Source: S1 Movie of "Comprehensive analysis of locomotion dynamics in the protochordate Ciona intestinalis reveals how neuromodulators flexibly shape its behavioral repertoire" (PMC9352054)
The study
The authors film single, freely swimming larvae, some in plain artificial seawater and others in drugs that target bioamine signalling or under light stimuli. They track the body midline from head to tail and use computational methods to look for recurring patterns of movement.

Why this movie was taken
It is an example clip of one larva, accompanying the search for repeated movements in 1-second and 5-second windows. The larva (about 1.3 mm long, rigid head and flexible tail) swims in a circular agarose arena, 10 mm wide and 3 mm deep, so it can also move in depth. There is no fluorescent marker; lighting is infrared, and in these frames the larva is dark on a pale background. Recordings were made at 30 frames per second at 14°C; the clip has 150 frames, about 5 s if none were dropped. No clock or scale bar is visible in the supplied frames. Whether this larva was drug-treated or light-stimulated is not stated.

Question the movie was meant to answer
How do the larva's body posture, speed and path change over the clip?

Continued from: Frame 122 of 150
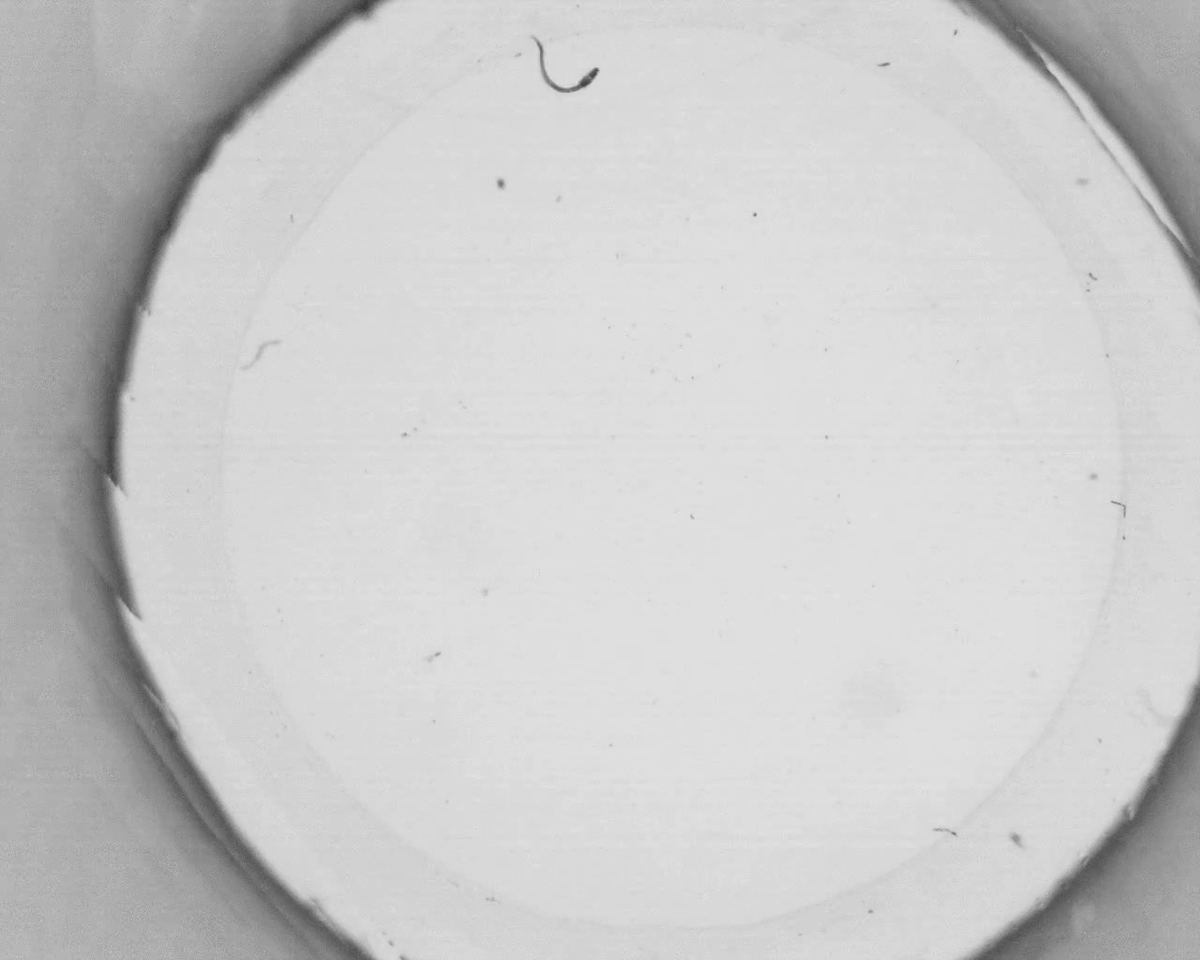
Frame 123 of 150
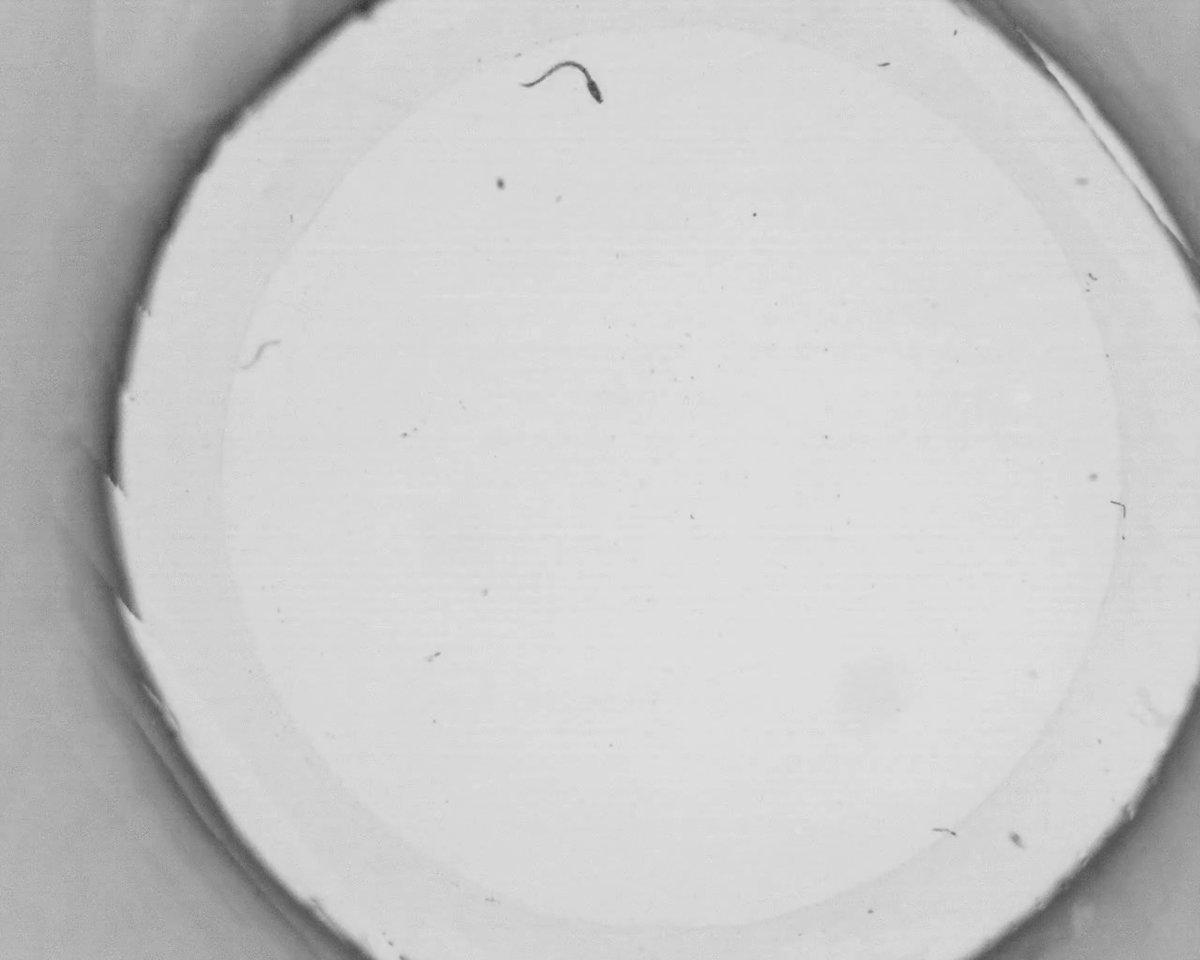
The larva's swimming circuit switches to the next half-stroke. The deep left-sided bend gives way within about 33 ms to a deep bend concave to its right, centred in the front and middle of the tail. A faint left curve remains toward the tail tip. The simplest reading is that the earlier left bend is passing off the rear while a right bend takes over ahead of it, again supporting a head-to-tail wave near 14 beats per second. A hidden extra beat is still possible.

The head swings roughly 105° right, and both head and tail tip move toward the right as the middle of the tail moves left. These opposed movements mark recoil in a flexing body, which advances only about 0.1 mm, in line with 3 mm/s. The tail-tip-to-head line even turns about 15° left, so stroke phase dominates this interval and it cannot show whether the rightward turn continues.

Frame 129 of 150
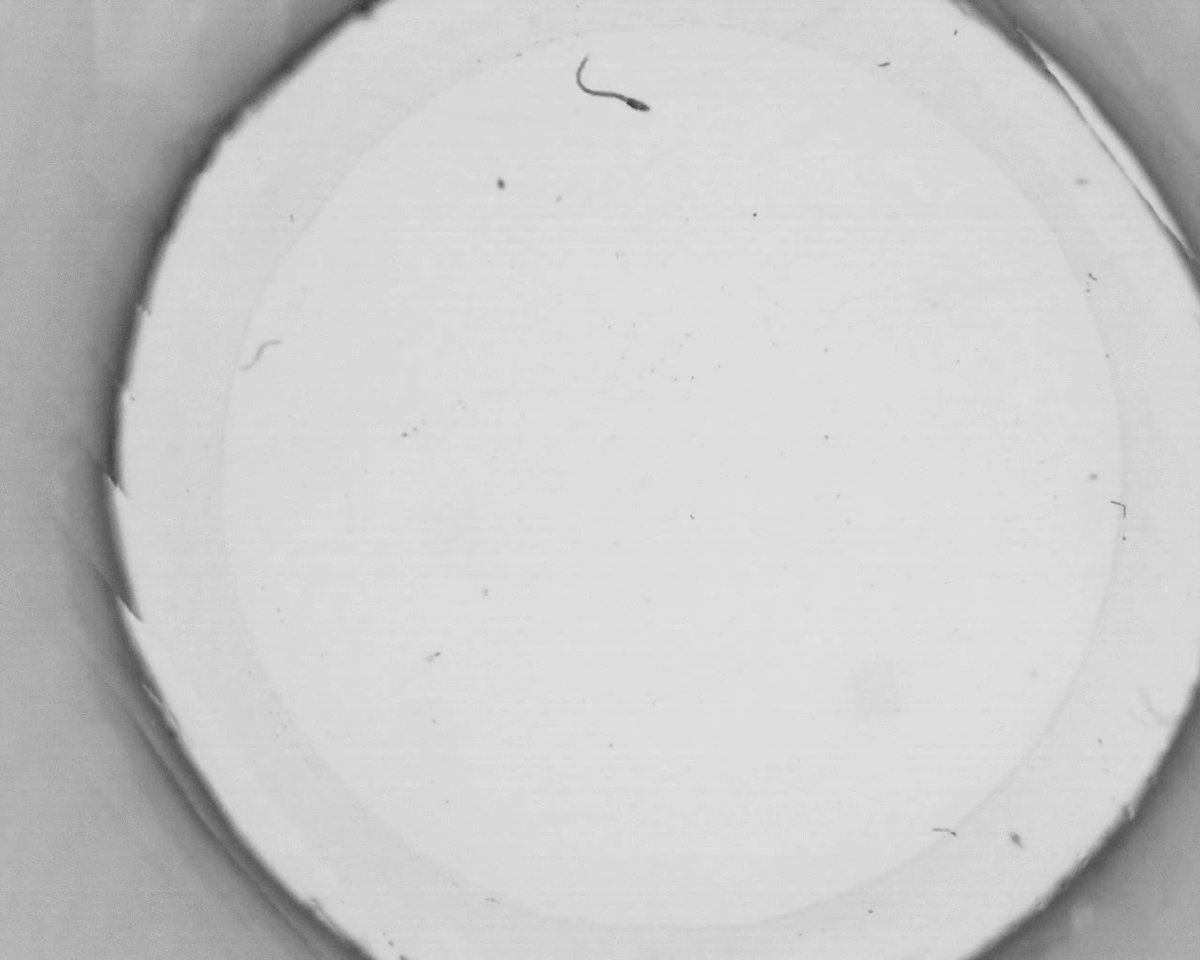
The swimming circuit keeps up its left-right rhythm without a pause, moving the body about 0.4–0.5 mm in 0.2 s, a little over 2 mm/s. Tail curvature reverses in every 33 ms frame. A right-sided bend at the front of the tail is repeatedly followed by one farther back, supporting a head-to-tail wave.

At every second frame, however, the bends appear slightly farther forward. If the wave runs from head to tail, each beat lasts slightly longer than 67 ms, which keeps the rate near 14 per second, barring hidden beats. Head swings also shrink from roughly 70–80° to under 20° while the tail still bends deeply. This favours shifting sample phase over changing contraction strength as the reason for the earlier widening.

The rightward turn continues: averaged over whole beats, the tail-to-head axis turns roughly 20° right, nearly pausing in mid-interval and quickening at the end. The path bends the same way, so stroke phase explains only part of the change.

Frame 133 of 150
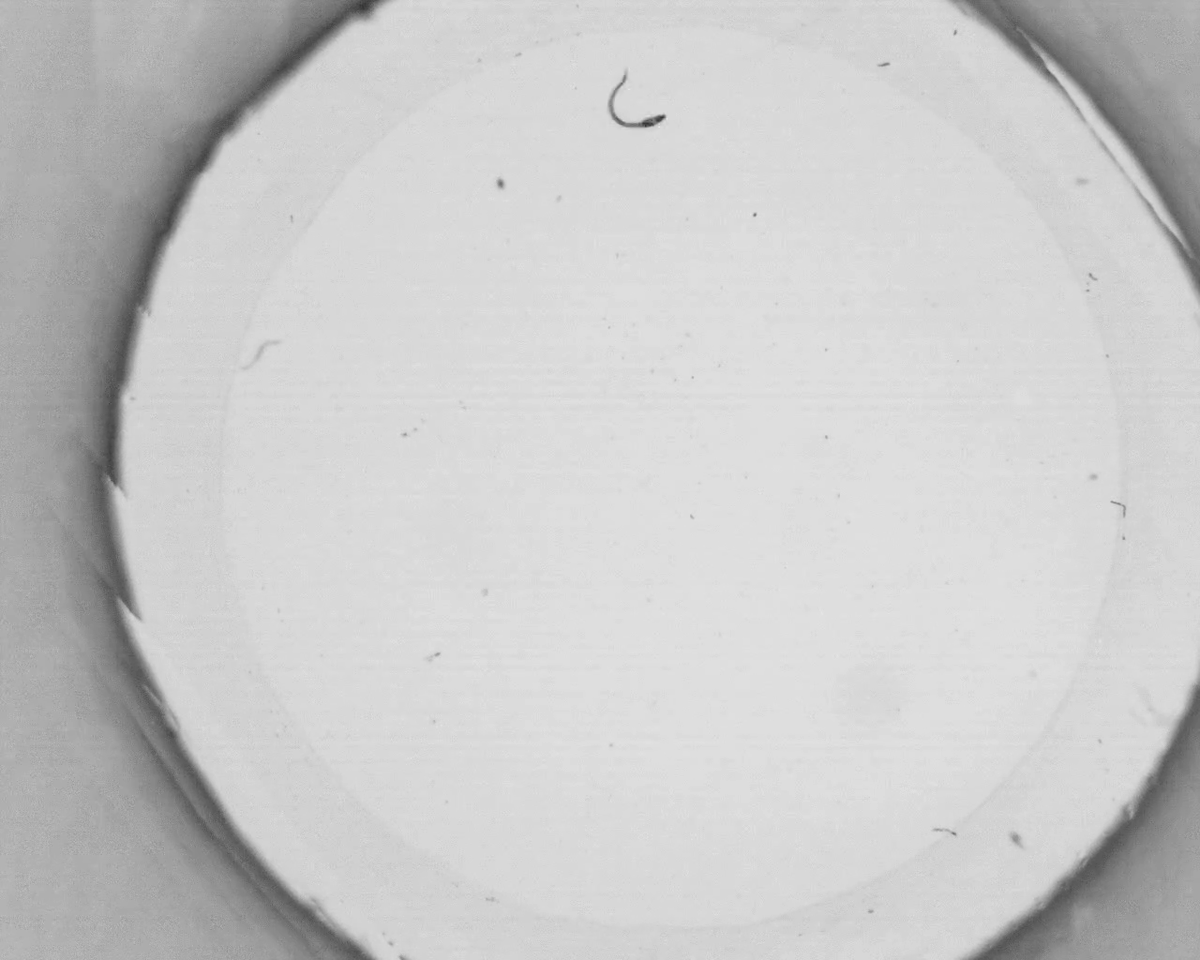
The larva keeps swimming at an almost unchanged rate of about 14 beats per second. Curvature still reverses every 33 ms, and in each second frame the bend lies farther forward: the left-sided bend shifts from the rear tail toward the front and middle. At frame 123 the front and middle were bent deeply to the right; ten frames later they are bent deeply to the left, almost a mirror image. If the wave runs head to tail, the sampling has slipped by half a beat, so about 4.5 beats fit into 0.33 s. That agrees with the rhythm earlier in the bout, barring hidden beats or dropped frames, and gives no sign that the circuit is tiring.

Head swings widen again, from about 50° to 115°, as the bends move forward. This return supports shifting sample phase rather than a change in muscle force.

The body travels about 0.3 mm in 0.13 s, roughly 2.5 mm/s. Its tail-to-head axis ends about 10° farther right, and the larva draws slightly away from the wall. Changing stroke phase could explain that small turn.

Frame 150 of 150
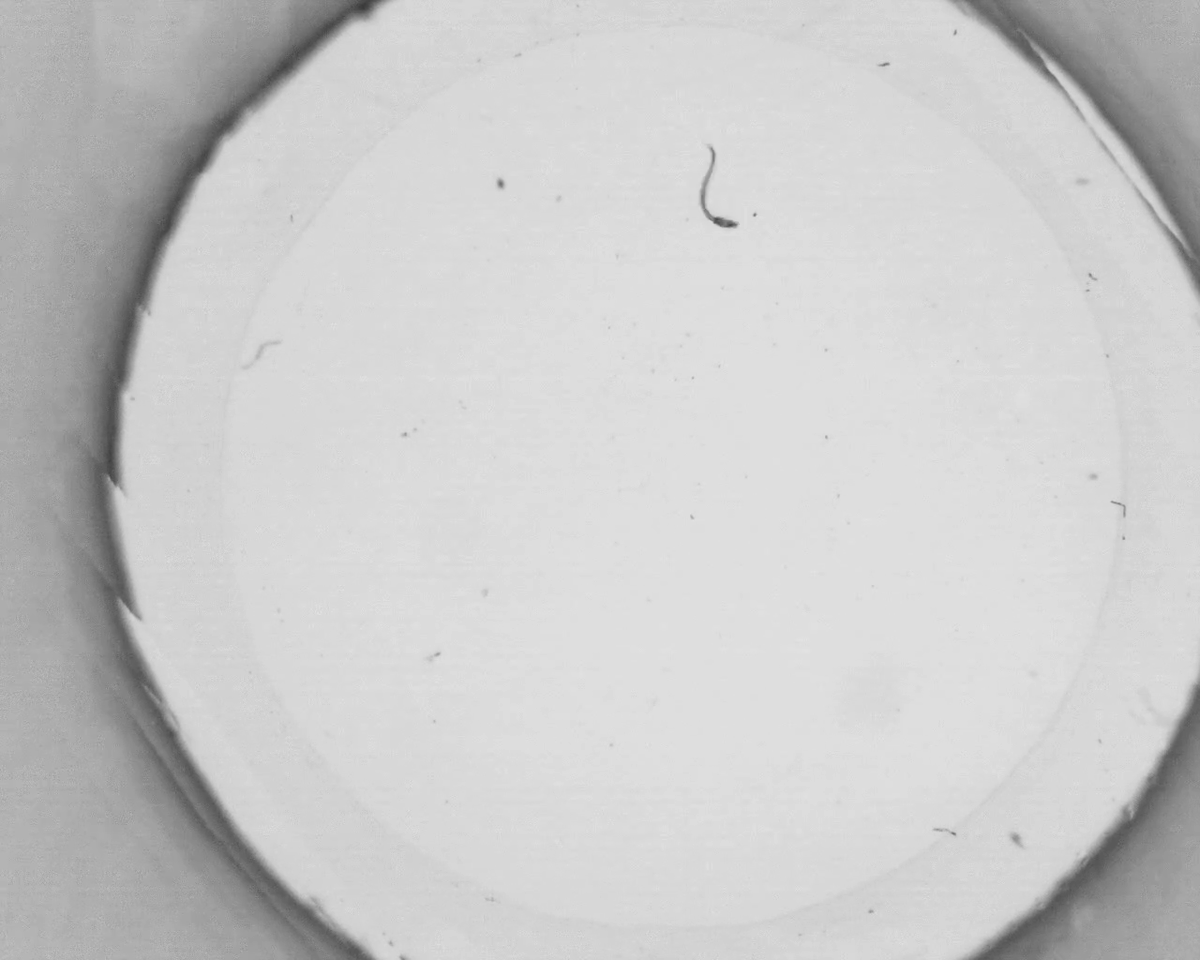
The swimming circuit is still running as the clip ends, and it carries the larva away from the wall toward open water. The head gains about 1.2 mm of clearance as the body travels about 1.4 mm in 0.57 s, near 2.5 mm/s, with no visible pause.

Left and right muscle bands keep alternating: deep right bends recur at frames 136 and 147, and front-left, rear-right S-shapes at 139 and 150. In each pair the bends lie slightly farther back in the later frame, so if the wave runs head to tail, slightly more than five beats fit into 0.37 s. That gives about 14 per second, the same as through the rest of the bout, barring hidden beats.

Between these matched postures the tail-to-head axis turns roughly 10–15° right, so a gentle right turn probably continues, beyond stroke phase alone. The clip thus holds a pause of about 2 s and an unfinished bout of about 2.8 s; what triggered the switch remains unknown.

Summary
A Ciona larva swims by contracting its left and right tail muscle bands in turn against a stiff notochord. In earlier work, cholinergic motor neurons excite the muscle and glycinergic inhibition helps the two sides alternate (PMC2822779).

At 0 s the tail is S-shaped, probably the last stroke of a bout. Within about 0.1 s the larva stopped, then held a shallow bend, concave to its right as viewed, for about 2 s. At 2.2 s the tail folded about 150° toward that side within a single frame, and the body turned roughly 100° in the next 0.3 s. Left-right bending then continued until the clip ended at about 5 s. It drove the larva along the wall at roughly 2–3.5 mm/s, taking the body as 1.3 mm long. The course veered gently right, then more sharply from about 3.3 s, and led into open water.

The simplest reading is a head-to-tail wave at about 13 beats per second in the first strokes and a nearly constant 14 afterward. At 30 frames per second, however, a forward wave near 14 looks like a reversed wave near 16 or a forward one near 44, so rate and direction are not independently proven. Nerve and muscle activity were not recorded.

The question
The movie answers this clearly for this larva at a coarse level, and only partly for individual strokes. Posture changes from a brief S (frame 1) to a steady one-sided bend (held to frame 66), then a deep fold and turn (frames 67–76), then alternating bends to the end. Speed goes from almost zero to about 2–3.5 mm/s. The path goes from stationary, through a sharp right turn, to travel beside the wall (frames 81–118) and a rightward arc away from it (frames 118–150). Similar postures recur within the bout, but pausing and restarting are each seen in full only once. Depth, drug and light effects cannot be judged.

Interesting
1. The resting bend, the starting fold and the later arc all favour the same side. Averaged over the beats from frame 80 on, the tail stays curved about 10° to the right, most during the fastest part of the arc, against about 45° at rest. This could mean biased motor tone, an asymmetric tail or a rolled body. I am confident of the match but unsure of its cause. Many larvae could be scored from two camera angles, with calcium imaging of both muscle bands and motor blockade to see whether the bend persists.

2. The bout opens with a fast one-sided fold and no visible contact. The study's companion clip, captioned a second example of startle-like behaviour, shows a resting larva also folding farther toward its already concave side, there the left. A distinct start command might reorient the larva before rhythmic swimming, or this may be an ordinary strong first stroke. Confidence is moderate that the manoeuvre recurs, and low for its cause. High-speed filming of spontaneous and evoked starts, with imaging or ablation of motor ganglion neurons such as the descending decussating pair, could separate them.

3. The apparent beat stays within about 13.8–14.3 per second from frame 80 on while the larva turns and its speed varies. Steering and speed may therefore be adjusted through the shape or size of the bends more than through rhythm rate, though water forces near the wall could also matter and aliasing could hide changes. Confidence is low to moderate. Filming at 200 or more frames per second with exact timestamps would test it.

